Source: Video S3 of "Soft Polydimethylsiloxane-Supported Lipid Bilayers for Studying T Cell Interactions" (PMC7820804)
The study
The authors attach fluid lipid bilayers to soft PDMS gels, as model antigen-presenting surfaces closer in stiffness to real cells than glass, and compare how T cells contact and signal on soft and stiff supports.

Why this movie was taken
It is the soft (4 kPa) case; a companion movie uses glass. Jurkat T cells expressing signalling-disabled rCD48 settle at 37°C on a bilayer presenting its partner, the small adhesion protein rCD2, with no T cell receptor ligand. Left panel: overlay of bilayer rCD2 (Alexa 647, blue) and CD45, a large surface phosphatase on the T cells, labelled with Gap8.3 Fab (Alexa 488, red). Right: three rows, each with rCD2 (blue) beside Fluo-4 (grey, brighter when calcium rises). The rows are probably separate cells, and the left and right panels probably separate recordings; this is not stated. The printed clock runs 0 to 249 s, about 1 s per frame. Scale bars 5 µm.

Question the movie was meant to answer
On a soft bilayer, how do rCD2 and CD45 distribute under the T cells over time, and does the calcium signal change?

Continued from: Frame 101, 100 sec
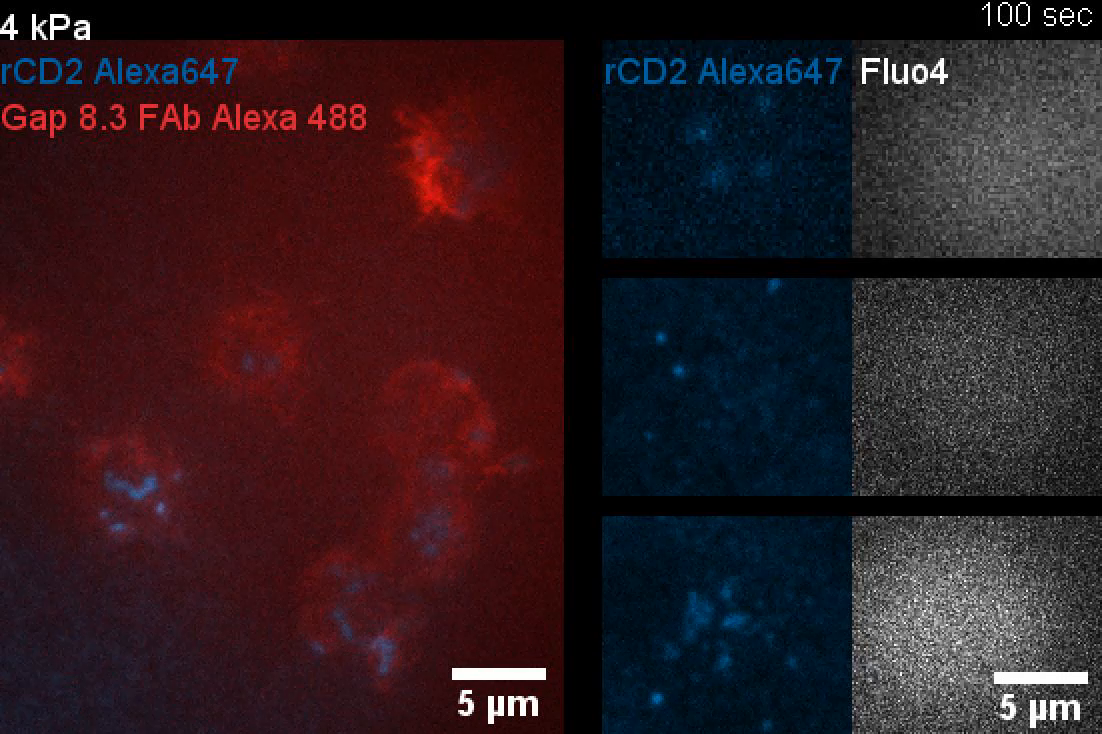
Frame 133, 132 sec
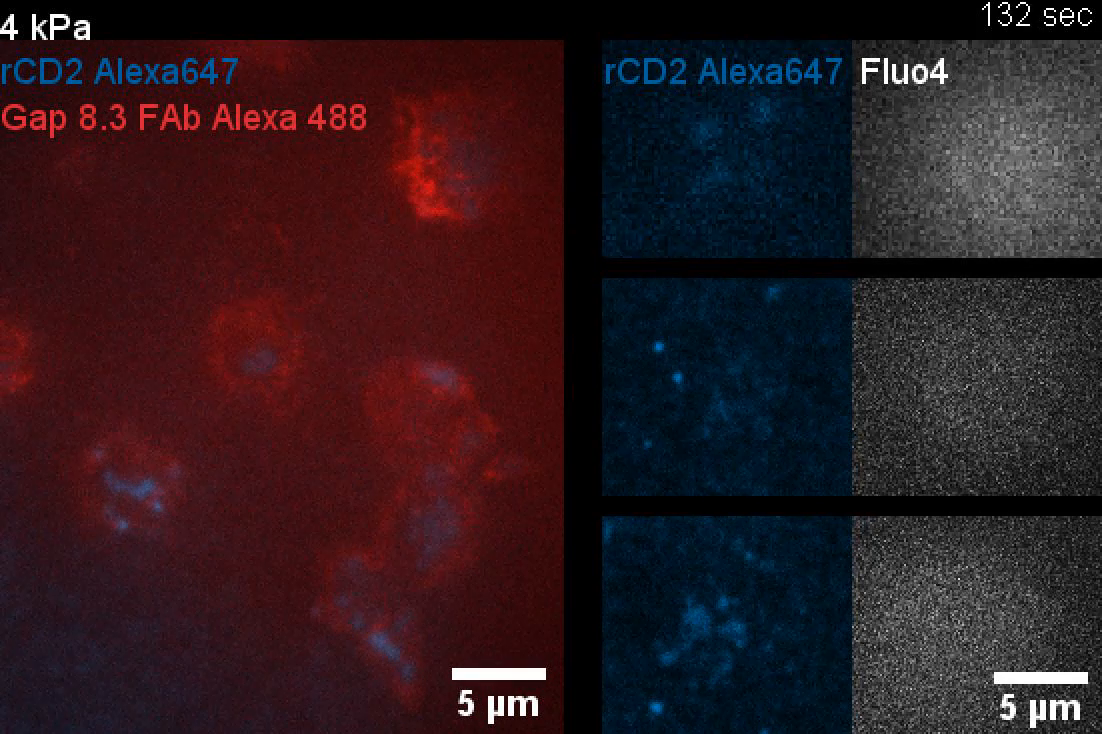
The bottom-row T cell is ending its calcium response while still adhering. Its Fluo-4 falls progressively through the interval, faster after about 126 s, and by 132 s only about a third of the rise is left, although its rCD2 cluster is as large as at any time so far. Contacts therefore do not hold calcium up by themselves; clearance by SERCA and PMCA probably overtakes waning release and entry. The top-row cell reaches its minimum at about 111 s and brightens modestly from about 118 s, most over the cell's centre. Bleaching cannot cause a recovery, so a small second release is possible, though refocusing could mimic it. The middle-row cell gains faint, diffuse rCD2 but no clear calcium rise.

Adhesions elsewhere consolidate. The central cell's two rCD2 spots become one patch of about 4 µm² inside a CD45 ring, and the upper paired cell builds an rCD2 patch at its far edge, both consistent with close contacts growing and displacing CD45. The lower paired cell widens its central rCD2 patch within a CD45 rim. The lowest cell narrows as its branched contacts align into a streak, probably through cytoskeletal pulling on bound rCD48. The lower-left cluster changes little.

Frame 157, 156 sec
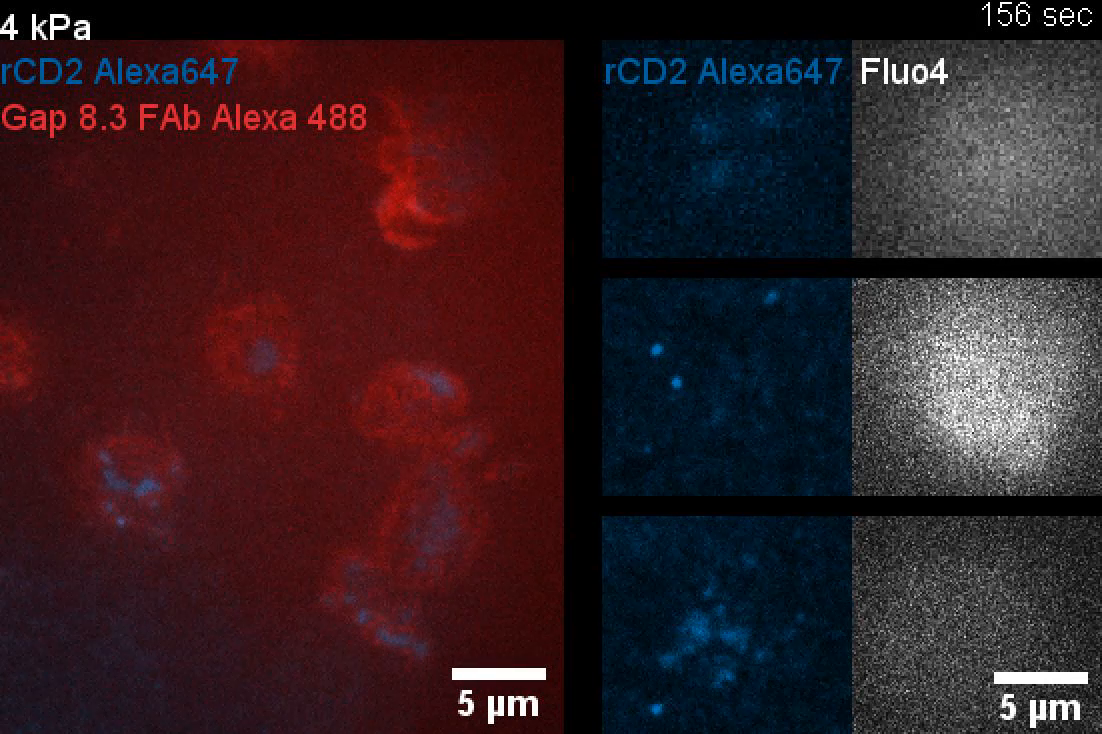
The middle-row T cell finally fires. Its Fluo-4 edges up by about 152 s, then climbs steeply across the cell by 156 s, as expected if IP3 receptors and calcium recruit one another into regenerative store release. Its two bright rCD2 spots, near the cell's edge, stay tiny but have slowly brightened, so they have gathered more rCD2 without any step at the moment of firing; faint diffuse rCD2 remains elsewhere. Its long silence was therefore a delay: small, persistent contacts may suffice, with chance setting when signalling crosses threshold. Spontaneous calcium activity remains an alternative. The three cells respond at very different times, and the bottom-row cell falls further toward baseline with its rCD2 cluster intact. The top-row cell holds its modest recovery, edging slightly higher by 156 s.

Adhesions change more gently. The central cell rounds up its rCD2 patch, and CD45 beneath it has dropped to about a third of the surrounding ring. That area carried CD45 before rCD2 arrived, so adhesion came first and exclusion followed. The upper paired cell draws in to a compact footprint but keeps its edge patch. The uppermost cell's CD45-rich membrane folds into curved ruffles that carry little rCD2, while its diffuse rCD2 patch behind them widens.

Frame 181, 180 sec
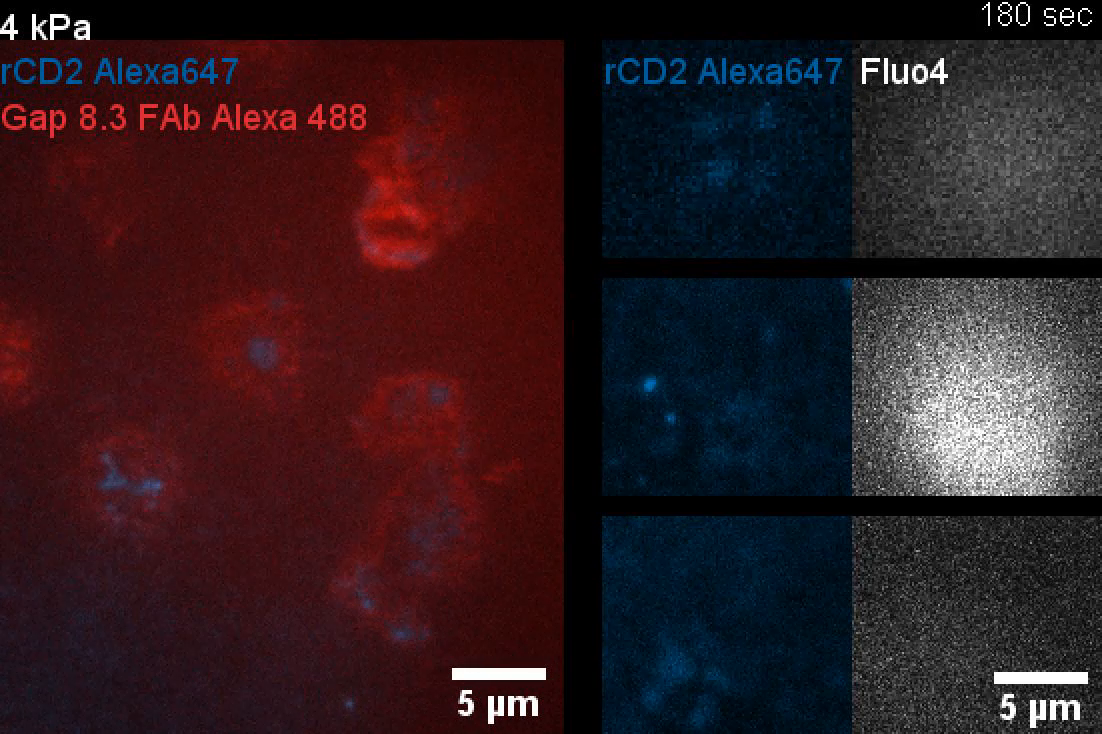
The middle-row T cell holds the calcium response it has just started. Its Fluo-4 levels off by about 158 to 160 s with its centre close to display white, as sustained store release and entry would produce, though further increase may be hidden. Its two main contacts do not clearly grow, so the response is not driven by expanding adhesion. Late in the interval its contacts and the bottom-row cluster are displaced about 2 µm in the same direction, with blur in the bottom row. This looks like sample or gel movement, not migration, and supports these two rows sharing one recording. The bottom-row cell drifts on toward baseline, and the top-row cell's modest recovery fades.

Adhesions elsewhere turn over. The lowest cell shrinks as its rCD2 streak breaks into separate spots, probably as bound pairs dissociate, while the lower paired cell keeps its broad patch. The lower-left cluster loses satellites while its core persists. The central patch remains inside its CD45 ring, with CD45 at its middle down to about a quarter of the ring. The uppermost cell's ruffles close into stacked CD45-rich arcs, and rCD2 now brightens along them as well as in the older patch behind, probably because the leading membrane has begun to bind.

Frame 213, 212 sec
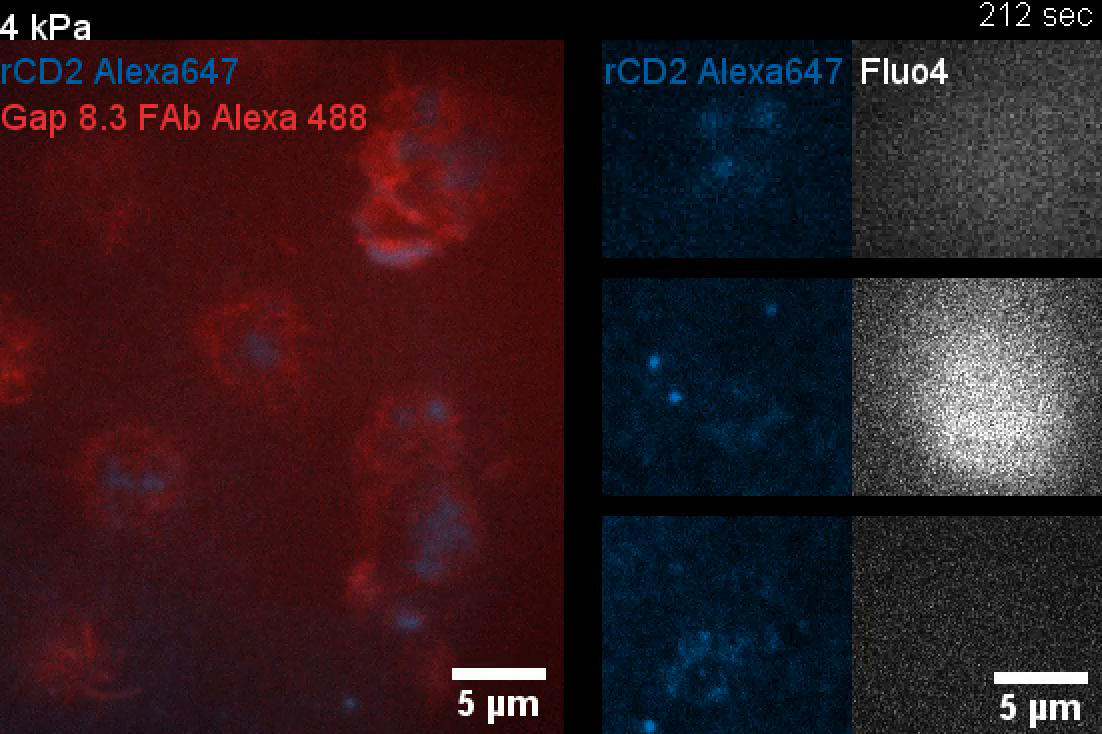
The T cells keep turning over their adhesions while calcium remains a cell-by-cell response. The uppermost cell, long a vigorous prober, now gathers more rCD2: a crescent strengthens along its lower margin beside CD45-rich arcs, which open into a looser ring, and diffuse rCD2 increases on its opposite side. Binding has probably caught up with ruffling, although CD45 still overlaps the crescent. The lower paired cell broadens its rCD2 patch within a CD45 rim, though slight defocus exaggerates this. Its lowest neighbour withdraws, leaving a small rCD2 spot and a CD45-rich remnant. The lower-left cluster thins and the central patch softens. From about 190 s, a new cell reaches the bilayer below the lower-left cell, spreading spiky CD45-rich membrane with little rCD2.

The middle-row cell sustains its calcium for nearly 50 s, then dims from about 204 s as clearance perhaps begins to win. A third rCD2 spot sharpens there, and the middle and bottom rows both shift partly back and refocus by about 191 s, supporting sample movement. The bottom-row cell reaches baseline over a persistent cluster. The top-row cell shows a brief Fluo-4 pulse, rising from about 196 s, peaking at 202 s and gone by about 213 s, roughly a fifth the size of its first response. It brightens the field more evenly than that response did, so it may be a small release or light from a neighbour.

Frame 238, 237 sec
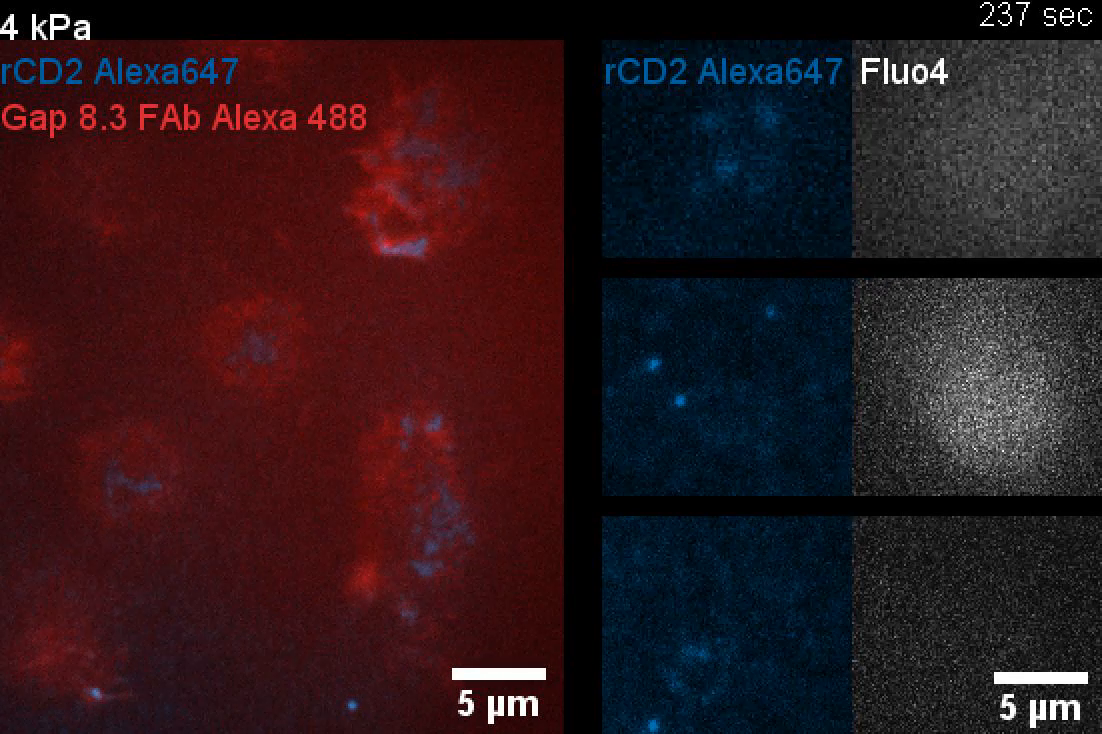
The middle-row T cell is now ending its calcium response while still adhering. Its Fluo-4 falls gradually across the cell, mostly after about 220 s, while its three rCD2 spots remain. A decline this late, after a long plateau, fits SERCA and PMCA clearance overtaking release and entry better than bleaching alone. All three cells have now risen and subsided with contacts still present, suggesting that adhesion does not hold calcium up, perhaps because channels inactivate or upstream signalling adapts. The top and bottom rows stay low. The bottom-row cell's rCD2 cluster thins by about half while a bright spot near it persists, so its adhesion is probably dissolving well after its calcium ended, though focus may contribute.

The newly arrived T cell gains a faint rCD2 streak at its lower edge by about 224 s, which becomes a bright spot by 237 s, probably its first close contact. The uppermost cell's CD45-rich ring breaks into coarse branches and its rCD2 crescent shortens into a bar. rCD2 sharpens under several cells together at about 233 s, and the lower paired cell's broad patch resolves into a fine network, so its smooth look was defocus but its large area is real. The lowest cell keeps only a small rCD2 remnant.

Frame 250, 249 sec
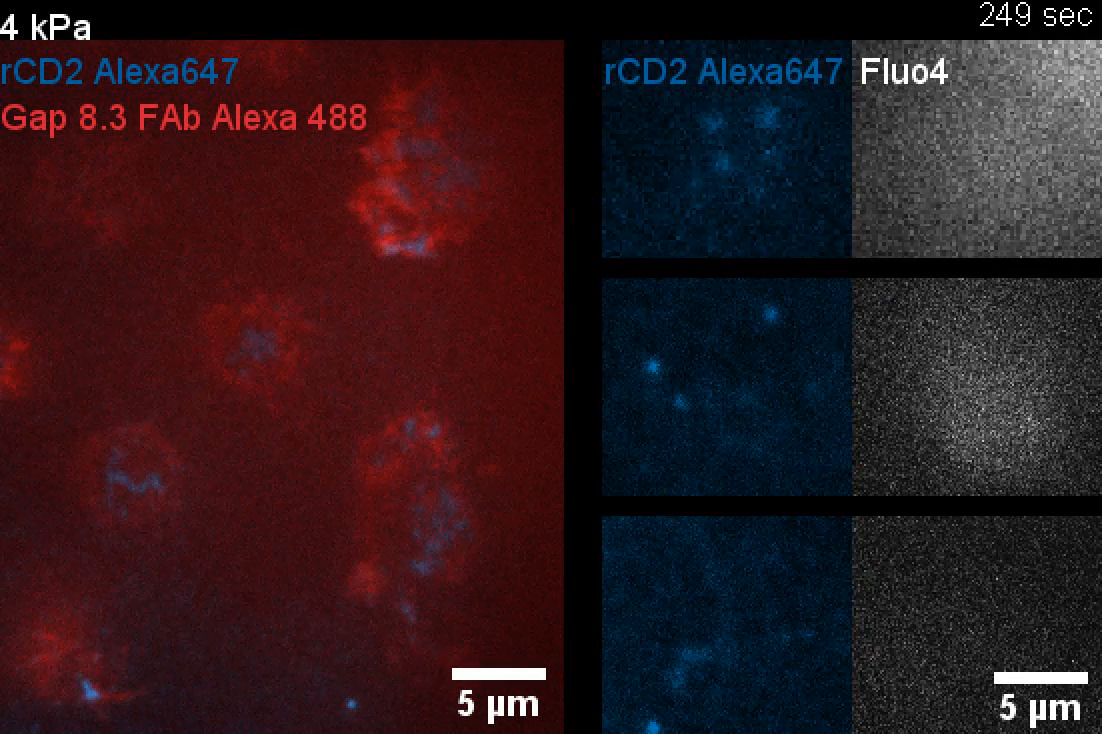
A cell beside the top-row T cell probably fires. The top row's Fluo-4 is low until about 243 s and then rises quickly to 249 s, but the gain is greatest at the corner of the field, several micrometres from the contacts, and fades smoothly away from it with no separate rise centred on the cell. The cell's own first response brightened from its centre, so out-of-focus light from a neighbour is the likelier reading. A second response of this cell is not excluded: refilled stores and recovered IP3 receptors could allow one, as in Jurkat calcium oscillations. Its few rCD2 spots stay in place without clear growth.

The middle-row cell keeps clearing calcium: its Fluo-4 falls steadily to about its baseline while all three contacts remain, the upper one strengthening as the lowest weakens. The bottom-row cell stays at baseline over a faded rCD2 cluster.

The newly arrived cell enlarges its first close contact, where rCD2 becomes a brighter, compact cluster beside CD45-rich membrane. The uppermost cell's rCD2 bar fragments as CD45-rich ruffles thicken around it, while the lower paired cell's network, a thin lower-left cluster and the central patch persist.

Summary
T cells probe the bilayer with ruffles. Where rCD48 meets mobile rCD2, binding traps it in close contacts that crowd out taller CD45. When contacts first form is hidden: rCD2 in the left panel comes on in one frame at 9 s, free bilayer included, and two calcium rows are blurred until 10 to 14 s. Over four minutes contacts link, fragment, grow or dissolve. The lower-left cell's spots join into a curved cluster that later thins; the central cell builds an rCD2 patch inside a CD45 ring; the lower paired cell's patch grows from about 5 to 14 µm² as its lowest neighbour withdraws. CD45-bearing membrane moves faster, probably driven by actin.

Calcium responds cell by cell. The top-row cell rises from about 15 to 24 s and declines from about 50 s; the bottom-row cell jumps at 55 s and falls progressively after about 90 s; the middle-row cell fires at 152 to 156 s, declines from about 204 s and is near baseline by 249 s. Store release, calcium entry and later pumping would explain these pulses, but none was tested. The top row also recovers slightly from about 118 s and brightens at 202 s and at 245 to 249 s; the last is probably a neighbour's light.

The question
The movie answers this largely, for a few cells. On the 4 kPa bilayer, rCD2 gathers into small clusters (49 to 249 s) and CD45 leaves them. Under the central cell CD45 is even until rCD2 arrives, then falls to about a third of the surrounding ring at 156 s and a quarter at 180 s. Under the lower-left cell it falls from equal at 11 s to about a quarter of adjoining membrane by 55 s, then partly recovers. Overlap elsewhere, as in the uppermost cell's crescent, shows that exclusion is uneven. Calcium does change: Fluo-4 is high in the top row at 49 s, the bottom row at 72 s and the middle row at 180 s, after contacts are visible. That fits ligand-independent triggering by segregation but does not prove it. CD45 and calcium are not shown together. In related work, nickel-chelating lipids alone triggered calcium in 24 to 60% of rCD48 Jurkat cells, and blocking the bilayer cut signalling to 11% without changing CD45 exclusion (PMC7859345); how rCD2 is anchored here is not stated. In the companion glass movie contacts spread to tens of square micrometres within about a minute, and calcium also rises, so the soft bilayer seems to limit spreading more than signalling, with few cells in each movie.

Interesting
1. Calcium starts about 15 to 24, 55 and 152 s into the clock, without a matching step in contacts; the middle-row cell fires over tiny spots that had been slowly gathering rCD2. Triggering may be a chance threshold event. Confidence is fairly high for the varied timing, low for the cause. Many cells with CD45 and calcium imaged together, with Lck inhibition and blocked or rCD2-free bilayers, would test it.

2. Calcium subsides while contacts remain: the bottom-row cluster is still at its largest as its calcium falls, and thins only after about 210 s. Signalling may adapt, or clearance may win. Confidence is high that contacts outlast calcium, low on mechanism; bleaching may contribute. Ratiometric calcium imaging, a ZAP-70 activity reporter and Orai1 or SERCA inhibitors would separate these.

3. The uppermost cell divides its underside: CD45-rich ruffles carry little rCD2 for about two and a half minutes, while a dim rCD2 patch grows behind them from about 10 s. Its front then binds a bright crescent, which fragments. Ruffling membrane or a dense CD45 barrier might delay adhesion locally. Confidence is moderate in the pattern, since rCD2 is dimly lit there, and low in the cause. Labelling rCD48, perturbing actin and trimming the CD45 ectodomain would distinguish them.

